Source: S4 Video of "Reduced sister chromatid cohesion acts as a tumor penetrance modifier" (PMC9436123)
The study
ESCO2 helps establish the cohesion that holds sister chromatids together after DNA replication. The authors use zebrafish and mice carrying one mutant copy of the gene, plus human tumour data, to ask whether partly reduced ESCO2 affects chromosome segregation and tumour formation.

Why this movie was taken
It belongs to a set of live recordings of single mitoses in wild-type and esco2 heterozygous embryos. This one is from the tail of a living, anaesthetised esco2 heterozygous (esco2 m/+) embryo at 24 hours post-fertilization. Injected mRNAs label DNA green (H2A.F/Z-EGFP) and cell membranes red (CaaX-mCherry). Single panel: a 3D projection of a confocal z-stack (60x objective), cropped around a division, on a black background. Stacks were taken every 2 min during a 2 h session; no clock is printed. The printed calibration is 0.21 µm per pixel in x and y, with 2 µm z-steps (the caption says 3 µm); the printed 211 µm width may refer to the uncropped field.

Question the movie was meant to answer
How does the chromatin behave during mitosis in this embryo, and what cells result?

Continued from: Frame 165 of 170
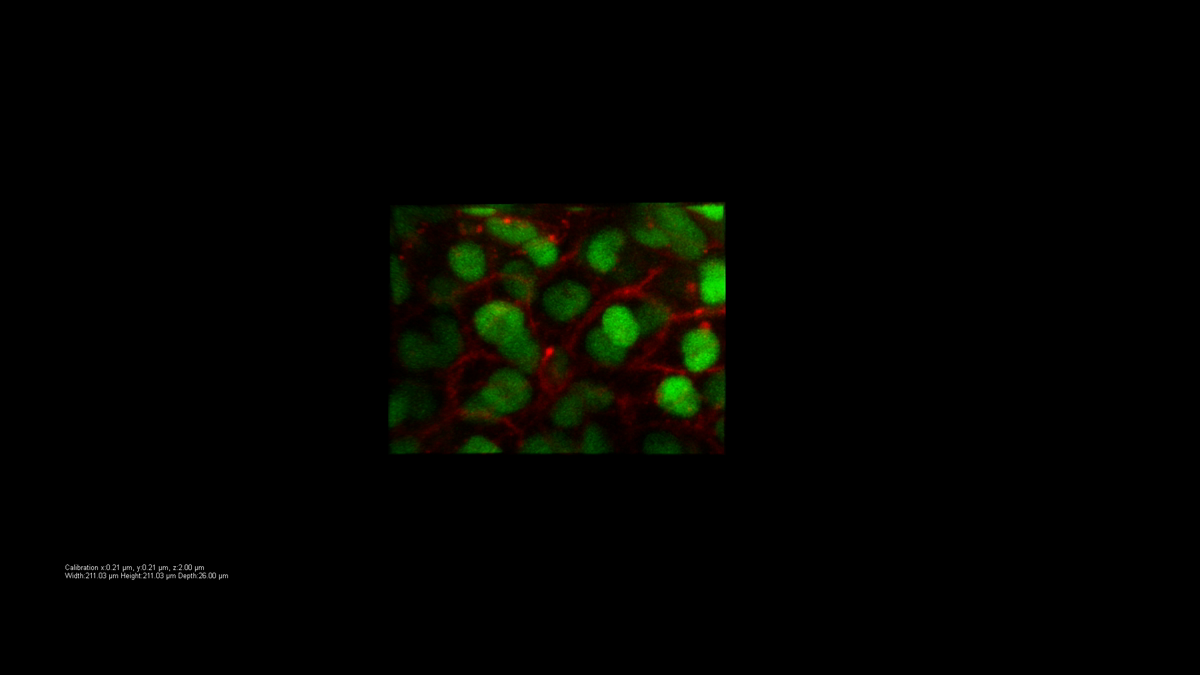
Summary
ESCO2-dependent cohesion normally holds sister chromatids together until anaphase, so a two-poled spindle can share them equally. In this embryonic tail, one cell with an oversized, three-lobed nucleus, or several nuclei (frame 1), condensed its chromatin into a jagged rosette by frame 23. It remained an irregular, clefted mass at frame 45 and never formed a single plate. The chromosomes opened into a three-armed star (frames 53–63) and parted into three sets at frame 65, probably on a multipolar spindle. The largest set then came apart in two, making four masses by frame 70; the fourth held about as much H2A.F/Z signal as the lowest set. It drew out toward the meeting furrows, then rejoined the set it had left by frame 113, and their shared outline smoothed by frame 135. Through frame 165 three unequal interphase nuclei persisted, the lowest small and dim.

No clock is printed, and each image is held for several frames: the 170 frames contain 39 distinct stacks. If these are 2 min apart, they cover about 76 min, and chromatin breakup to anaphase took about 22 min. The wild-type recording from the same set took about 26 min by the same count, so no long arrest preceded the abnormal anaphase.

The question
The movie answers partly. The chromatin behaves abnormally: it condenses and separates, but into three sets rather than two (frame 65), one of which temporarily splits (frames 70–93). Three unequal nuclei result (frames 113–165), and CaaX membrane between the lobed nucleus and its sisters, with a thinner strand between those two, suggests three daughter cells. Aneuploidy is likely.

Incomplete borders leave open whether every daughter sealed off; in colorectal cancer lines, 40–67% of multipolar segregations failed to complete cytokinesis [PMC2719800]. Spindle poles, sister cohesion and chromosome number are not visible. The displaced chromatin probably joined a main nucleus, so a lasting micronucleus is not established. The wild-type recording shows a plate and a two-way division, but one cell of each genotype cannot show that reduced ESCO2 caused the difference.

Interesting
1. The mother nucleus was already lobed before mitosis (frame 1) and covered about twice the area of neighbouring nuclei. An earlier failed division could have left several nuclei, extra DNA and extra centrosomes, making this a second-generation error. The short time to anaphase fits that better than poles splitting in a long arrest, which in human cells followed chromosome scattering by an hour or more [PMC3149067]. Confidence: moderate, because projection can merge nuclei. Test: follow the lineage from earlier stages with a centrosome marker and measure DNA content.

2. A substantial chromatin mass left one set and seemed to rejoin it (frames 70–135). It may be a fourth spindle set that ended in the same daughter, or a large group of lagging chromosomes. Joining before the envelope closed could spare it from becoming a micronucleus while still leaving the wrong chromosome number. Confidence: moderate for the joining, low for its origin and for a shared envelope. Test: image spindle-pole and nuclear-envelope markers with finer z-steps and photolabel the displaced chromatin.

3. A faint H2A.F/Z body cupped by CaaX membrane became clear late between the daughters (frames 153–165). It is probably the nucleus of a deeper cell, since a faint trail links it to a dim nucleus seen there before anaphase. The bright CaaX spot beside it also predates anaphase (followed from frame 35), so it is not this division's midbody. Confidence: moderate for the spot, low to moderate for the body. Test: examine single z-planes, add a midbody marker, and follow the daughters for longer.

